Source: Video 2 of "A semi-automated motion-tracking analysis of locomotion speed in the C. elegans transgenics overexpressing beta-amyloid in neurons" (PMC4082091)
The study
The authors use Multi-Worm Tracker software to measure crawling speed in C. elegans that express human beta-amyloid 1-42 in all neurons (strain CL2355, called the AD strain; snb-1 promoter, smg-1ts background), and compare them with wild-type N2 at several adult ages. They also score egg hatching.

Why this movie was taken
It is the AD-strain example at day 7 (called middle-aged), paired with a wild-type video. Worms are on an NGM agar plate, filmed through a stereomicroscope with a USB camera; strains were maintained at 15°C on E. coli OP50. There is no fluorescent marker. The paper does not explain the red grid. A 3 min recording was shortened to a 35 s video; whether by speeding up or cutting is not clearly stated. No clock or scale bar; quality was reduced by file conversion.

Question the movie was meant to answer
How do day 7 worms expressing beta-amyloid in neurons move on the plate over the recording?

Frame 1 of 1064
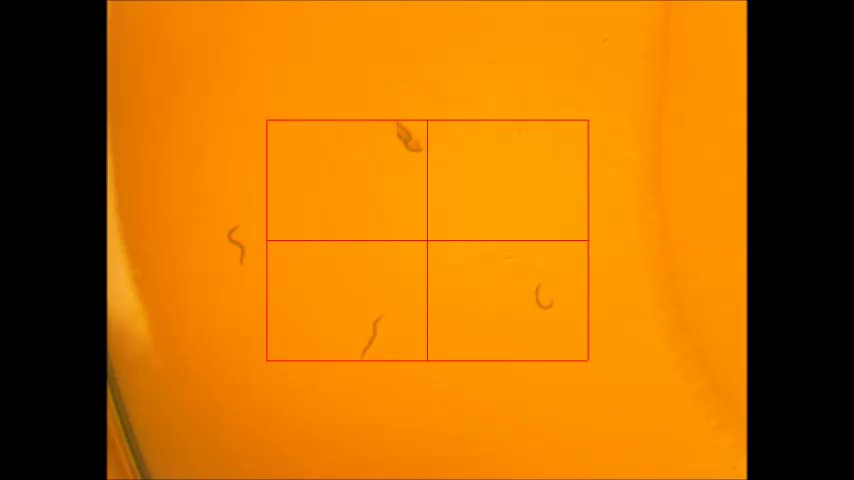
These day 7 adult C. elegans are probably expressing human beta-amyloid 1-42 throughout their nervous systems, and the movie asks how well those neurons can still drive crawling. A worm crawls on its side by passing dorsoventral bends along its body. Cholinergic motor neurons contract the body-wall muscle on one side while GABAergic neurons relax the opposite side, proprioceptive feedback carries each bend to the next segment, and command interneurons select forward or reverse. The agar grips the body sideways, so the bends become thrust. In other work, neuronal beta-amyloid disturbs synaptic transmission and behaviour. Ageing also weakens motor neurons and then muscle, so a slow worm here could reflect either cause. The wild-type pair can help separate age from strain, but the AD strain also carries an smg-1 mutation, so wild type alone cannot isolate beta-amyloid.

At the start, the worms hold different postures. The one nearest the plate wall carries a clear S-shaped bend, so its muscles can still set up alternating dorsal and ventral contraction. Another is nearly straight with shallow bends, and a third is curved to one side in a hook, as in a turn or a resting posture. The dark, looped shape at the top of the grid is either one coiled worm or two in contact. Posture alone cannot show whether any of them is moving.

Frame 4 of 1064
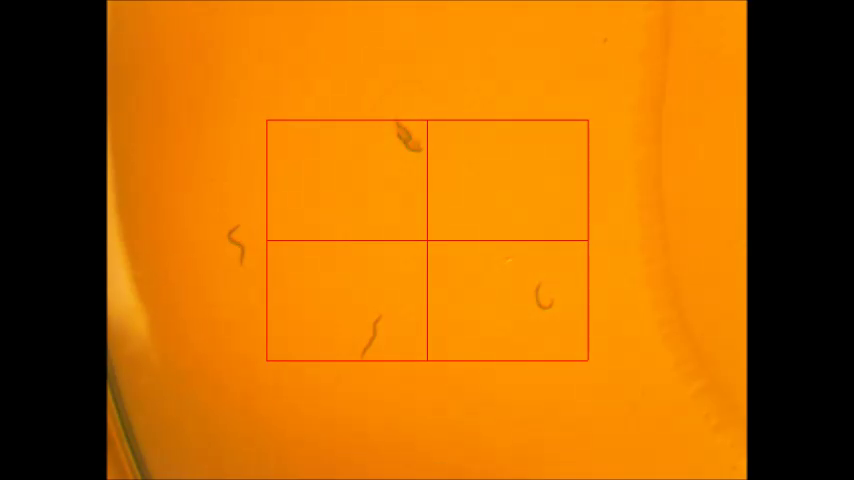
None of the worms visibly changes posture or position over this interval. The worm near the plate wall keeps its S-bend, the hooked worm keeps its curve, and the looped shape at the top of the grid stays the same. No wave is yet seen travelling along any body. The held bends may reflect sustained muscle tone, or may simply be kept by surface tension, which presses a worm onto the agar.

This says little about beta-amyloid or ageing, because three frames are only about 0.1 s of video, or roughly half a second of real time if the recording was sped up. In other work, healthy adults on agar take a few seconds per undulation, so at the shorter estimate even an active worm would barely shift. A paused worm, a slow one and a normally crawling one cannot yet be told apart.

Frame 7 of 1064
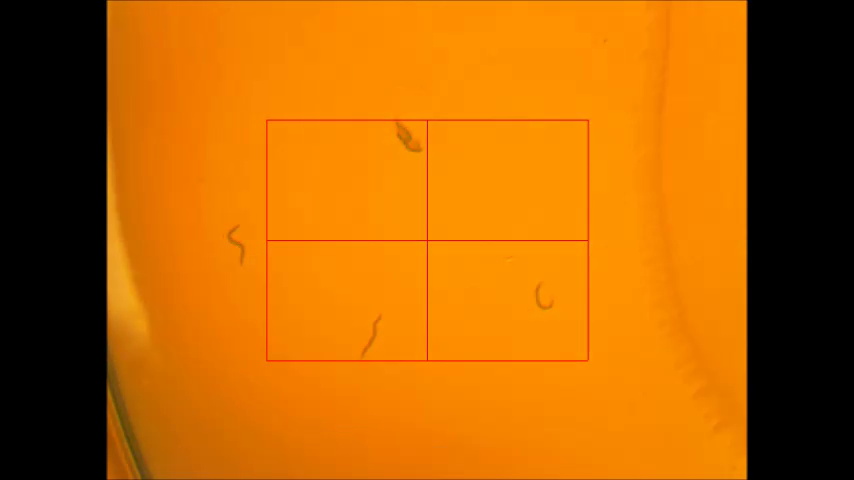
The worms are still not visibly crawling: the one near the plate wall keeps its S-bend in place, and the straighter, hooked and looped bodies keep their outlines too, so no bend has yet passed along any body.

From the first frame, about 0.2 s of video has passed, or roughly 1 s of real time if the recording was sped up. In other work, average adult wild-type speeds are mostly about 0.1 to 0.25 mm per second on bare agar but only about 0.02 to 0.12 on food (PMC2373883), so a 1 mm worm covers anything from a few hundredths to a quarter of its length in a second. On the sped-up reading, fast roaming is therefore unlikely, but a worm dwelling on food could look this still. If the clip plays in real time, the stillness remains uninformative. Neither reading separates beta-amyloid from ageing or an ordinary pause.

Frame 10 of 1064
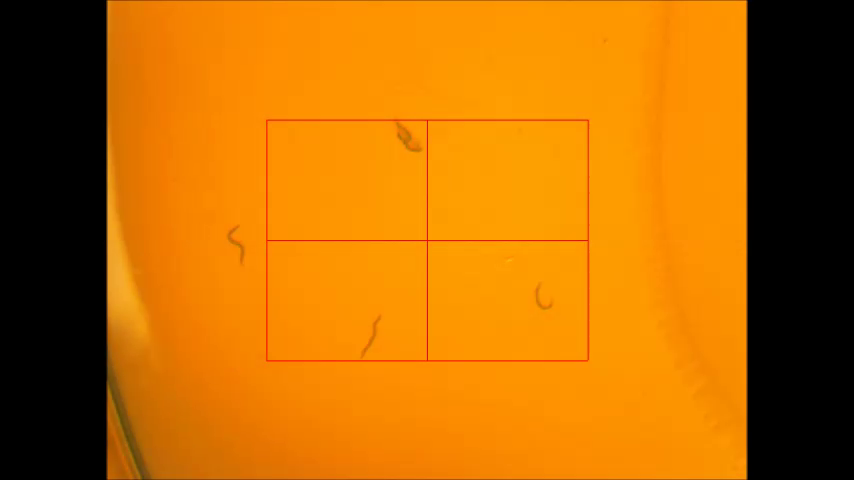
The worms still show no crawling: the S-bend near the plate wall has not travelled along the body, the straighter and hooked worms have not advanced or swung their ends, and the looped shape has not opened. No cycle of alternating dorsal and ventral contraction is therefore visible in any of them.

About 0.3 s of video has now passed since the start, or roughly 1.5 s of real time if the recording was sped up. On that reading, a steadily crawling adult would probably have shifted its bends by a sizeable part of a wave, so a pause or very slow movement becomes somewhat more likely; in real time, the interval remains too short to judge. Stillness also does not show that the motor circuit has failed, because worms in other work pause spontaneously, and small head or pharyngeal movements could be missed at this resolution.

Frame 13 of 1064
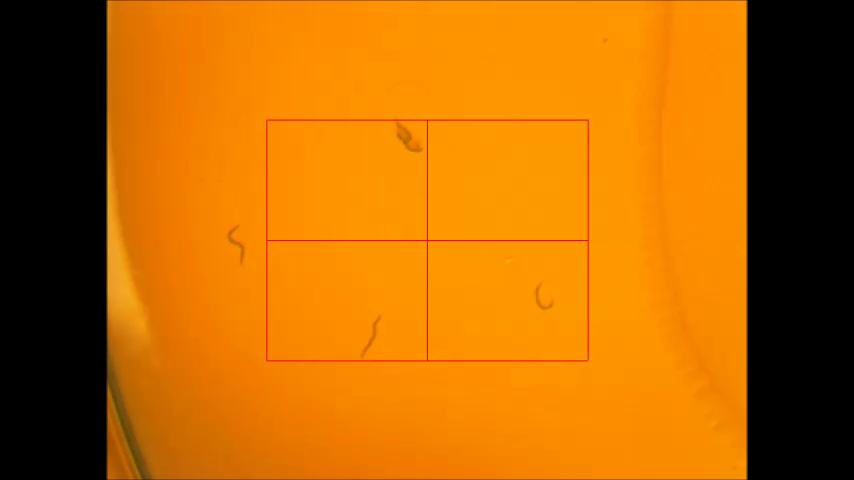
The worms remain in place with no visible propulsion: the S-bend near the plate wall, the shallow bends of the straighter worm, the hook and the looped shape all persist. The slight background change is image refresh, and the bodies stay put through it.

About 0.4 s of video has now passed since the start, or roughly 2 s of real time if the recording was sped up. What matters more now is that every visible animal is still at once. Each worm's command interneurons choose pause or movement largely independently, so if the clip is sped up, chance pauses in all of them become less likely than a shared low drive to crawl. That could come from beta-amyloid, age or plate conditions, and this movie alone cannot say which. If it plays in real time, shared stillness over so short an interval means little.

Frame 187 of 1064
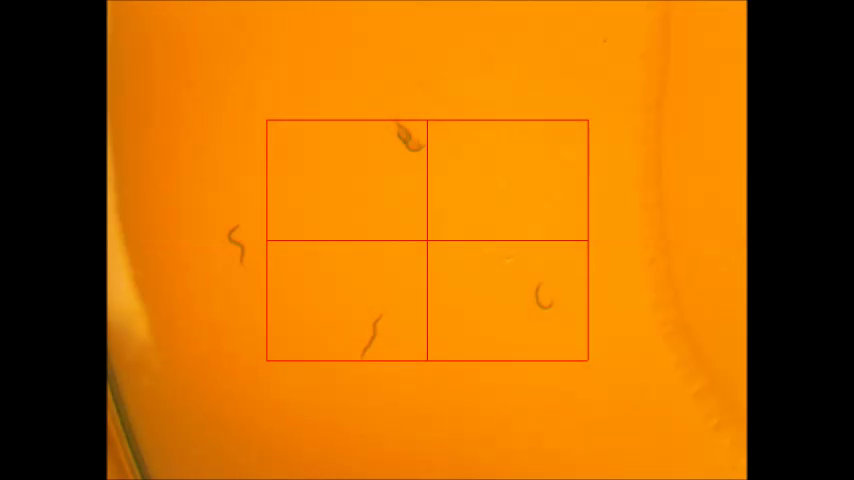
The worms have gone without crawling long enough for their stillness to mean something: about 6 s of video has passed since the start. In the paired wild-type movie of the same age, crawling worms cover about 0.3 to 0.55 of a body length per second of video, so over 6 s they would travel roughly two to three body lengths. Those speeds would be unusually high in real time for worms about 1 mm long (compare PMC2373883), and the worms move smoothly without jumps, so the recordings were probably sped up about fivefold and this stillness probably lasted about 30 s. Here the S-bend, the shallow-bended body and the hook remain in place.

The looped shape is not completely still. Early in this interval its free lower end swung up by about a twentieth of a body length, taking about 2 s of video, and then held the new position. A local contraction probably did this, so at least one worm in that shape can still bend.

The motor circuit is therefore generating no sustained propulsive wave in these animals. Weak command or motor-neuron output, weakened muscle or prolonged quiescence could each explain this, and the movie cannot assign it to beta-amyloid or show that the worms are unable to move.

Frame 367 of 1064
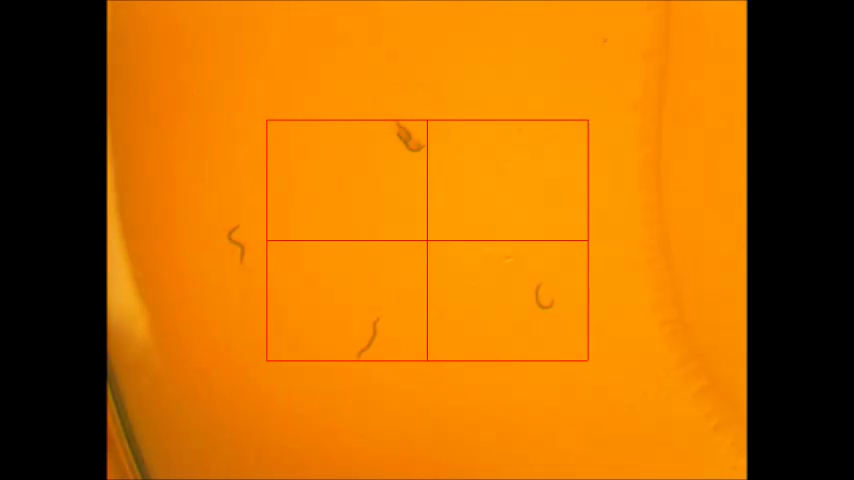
The straighter worm can still turn nerve signals into muscle contraction. It first drew its lower end in by several hundredths of a body length, then extended it and swept it sharply to one side, and within about a second of video turned it back, leaving the body more curved and the upper end slightly drawn down. A sideways sweep at the end the worm then edged toward resembles head searching, so the lower end may be the head. At least some of its motor neurons and body-wall muscle are probably working, which argues against complete paralysis.

The bending earned it little travel: its body shifted by less than a tenth of a body length over about 6 s of video, where the crawling worms in the wild-type pair cover two to three body lengths.

The hooked worm also moved without travelling. Its upper arm straightened for about 1.5 s of video, roughly 8 s if sped up, and then curled back to its old shape. This worm is therefore alive and can relax and re-form its bend. The S-bent and looped bodies stay in place. Weak rhythm or wave propagation, ageing and quiescence all remain possible causes.

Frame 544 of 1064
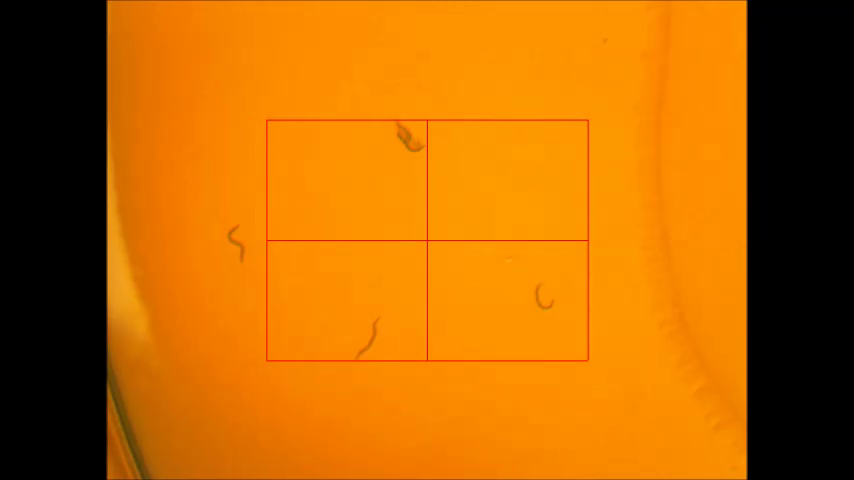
The straighter worm has not turned its earlier bending into crawling. Its curved posture persists, with at most a slight lengthening at the lower end that is close to the detection limit. The hooked worm keeps its shape and place, and the looped body has not opened further.

The S-bent worm makes one small movement at the very end of this interval: its lower end draws in by about a twentieth of a body length while the rest of the body keeps its place. This is probably a brief local contraction. A posterior contraction of the defecation cycle would look similar, but one such event cannot identify it.

This adds about 6 s of video, or roughly 30 s if sped up, with no bend seen travelling along any body. A brief pause now looks less likely than lasting quiescence or weak locomotor drive. The straighter and hooked worms have shown that they can bend, so their limit may lie more in starting or sustaining the rhythm than in muscle contraction itself, although weak muscle could also produce an occasional bend. The movie still cannot separate beta-amyloid from age or plate conditions.

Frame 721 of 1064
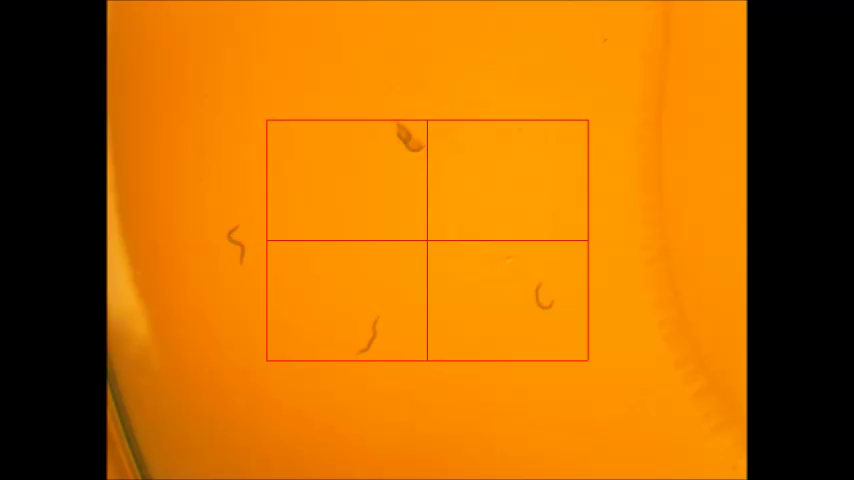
The straighter worm's motor circuit is still active: its lower end has drawn in and begun to turn to the side, while the body slid back toward the upper end by about a twentieth of a body length. The change develops gradually late in the interval, so this is another real contraction rather than flicker. The S-bent worm's lower end, drawn in a moment ago, relaxed back to its earlier position, so that contraction was brief. The hooked worm shows no clear change, and the looped shape has not opened.

Neither small change became crawling. In the straighter worm, motor neurons and muscle can probably bend one region and shift the body slightly, but no sustained train of bends follows. Weak proprioceptive coupling, low command drive or weak muscle could each cause this, as could brief posture adjustments in a quiescent worm. After about 24 s of video, or 2 min if sped up, persistently low locomotion looks more likely than a chance pause, but its cause remains open.

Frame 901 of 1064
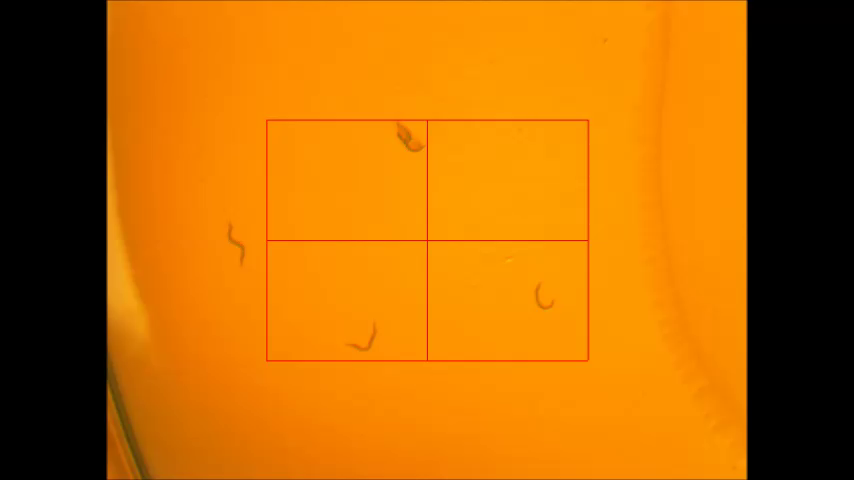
Two worms now show short bouts of propulsion, starting within about a second of video of each other. The straighter worm curls its lower end up, then straightens and carries it out to the other side as the body follows. It slides roughly a fifth of a body length, lower end leading, while its main bend stays at the same spot on the agar and so passes backward relative to the body. That is what a travelling bend does, so wave propagation is not lost in this worm. The slide took only about 2.5 s of video, roughly 13 s if sped up, and then stopped. At about 0.08 of a body length per second of video, it was still several times slower than crawling worms in the wild-type pair.

The S-bent worm first slides several hundredths of a body length toward its lower end, drawing the upper end in along its own track and adding a new bend at the lower end. It then slides back and extends the upper end on a new heading, which straightens the sharp upper bend. This is a short switch of direction rather than a sweep of one end alone. Backing up and then going forward on a new heading would fit the upper end being the head, but the two ends cannot be told apart.

The hooked worm briefly straightens its upper arm and curls it again, as it did before, and the looped shape shows no clear change. The near-simultaneous starts could be chance or a shared stimulus such as vibration. Locomotor output is low but not absent, and its cause remains open.

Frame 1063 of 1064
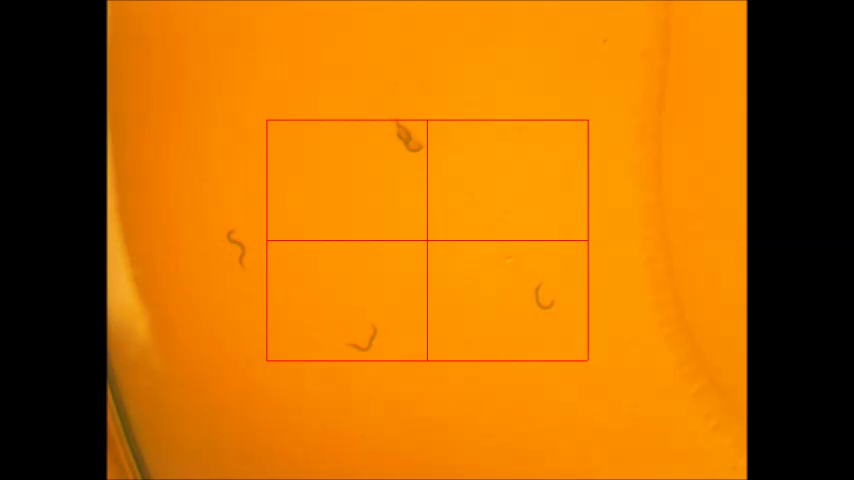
The S-bent worm reverses direction again: it slides toward its lower end by about a fifteenth of a body length, drawing in the upper end, re-forming the sharp upper bend and deepening the lower one, much as in its earlier bout. Its command interneurons are probably still switching direction, and its motor neurons can alternate bends along the whole body, so activity is not confined to one tip. Each slide is short and cancels the one before, so the worm gains almost no ground.

The formerly straighter worm has drawn its upper end in slightly and added a bend there, while its lower end has stopped advancing, so its earlier propulsion was intermittent. The hooked worm shows no clear change, and any change in the looped shape is near the detection limit.

Over about 35 s of video, or 3 min if sped up, these worms bend locally and shuffle but rarely travel. In the paired wild-type movie, several worms of the same age crawl with continuous waves across many body lengths, although one stays in place and only flexes one end. The contrast fits weaker locomotion in the AD strain, but with one plate each, and strains that also differ in smg-1, it does not prove that beta-amyloid is the cause.

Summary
C. elegans crawls when command interneurons select a direction, cholinergic and GABAergic motor neurons bend the body from side to side, and proprioception passes each bend along as thrust against the agar. Here these neurons probably also carry beta-amyloid 1-42. The system made local bends and short slides but little net travel. For the first 6 s of video (about 30 s if the 3 min recording was sped up) no worm crawled, and only the looped shape's lower end swung up slightly and stayed there. By 12 s, the straighter worm had drawn in, swept its lower end to one side and back, and shifted slightly, while the hooked worm had straightened its upper arm and curled it again. At about 18 s the S-bent worm briefly drew in its lower end. From about 24 s two worms became active almost together. The straighter worm slid roughly a fifth of a body length in about 2.5 s, lower end leading, and stopped. The S-bent worm slid toward its lower end, returned with the upper end on a new heading, and by 35 s had slid toward its lower end again. The hooked worm repeated its brief straightening at about 28 s. The plate wall and the hooked worm's position stay fixed, so camera or plate drift does not explain these movements.

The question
The movie answers largely. These day 7 worms move little: they hold postures for long periods, bend locally now and then, and rarely gain ground. Frames 1 to 187 show the initial stillness, frames 243 to 335 show bending in the straighter and hooked worms, and frames 745 to 901 and 1003 to 1063 show the brief slides. No worm crawls with sustained waves. In the paired wild-type movie, crawling worms cover about 0.3 to 0.55 of a body length per second of video with continuous waves, although one worm there also stays in place. The straighter worm's best bout reached about 0.08. Wild-type speeds would be unusually fast in real time for worms about 1 mm long (compare PMC2373883), so playback is probably sped up about fivefold. Absolute speed stays uncertain without a scale bar. With one plate per strain, three clearly separate worms plus one looped shape, and an smg-1 difference, the low movement cannot be pinned on beta-amyloid.

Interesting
First, the S-bent worm shuffled back and forth, sliding toward one end, returning, and sliding again. Direction switching may survive while sustained forward drive is weak. I am confident of the shuffling, but not of which end is the head. Higher magnification with calcium imaging of the command interneurons for forward and backward movement would test this.

Second, the hooked worm twice straightened one arm and curled it back to nearly the same shape, without travelling. It is therefore alive and can bend, so quiescence or weak drive is more likely than death or complete paralysis. Gentle touch, light stimulation and pharyngeal pumping counts would separate these possibilities.

Third, the clearest activity came late, in two worms within about a second of video of each other, after long stillness. A shared stimulus such as vibration may have roused them, which would mean low movement partly reflects behavioural state, such as food-induced dwelling, rather than lost capacity. With so few worms, chance is plausible. Controlled taps, and longer recordings on and off food with uninduced CL2355, a matched no-amyloid strain and wild type, would test this.

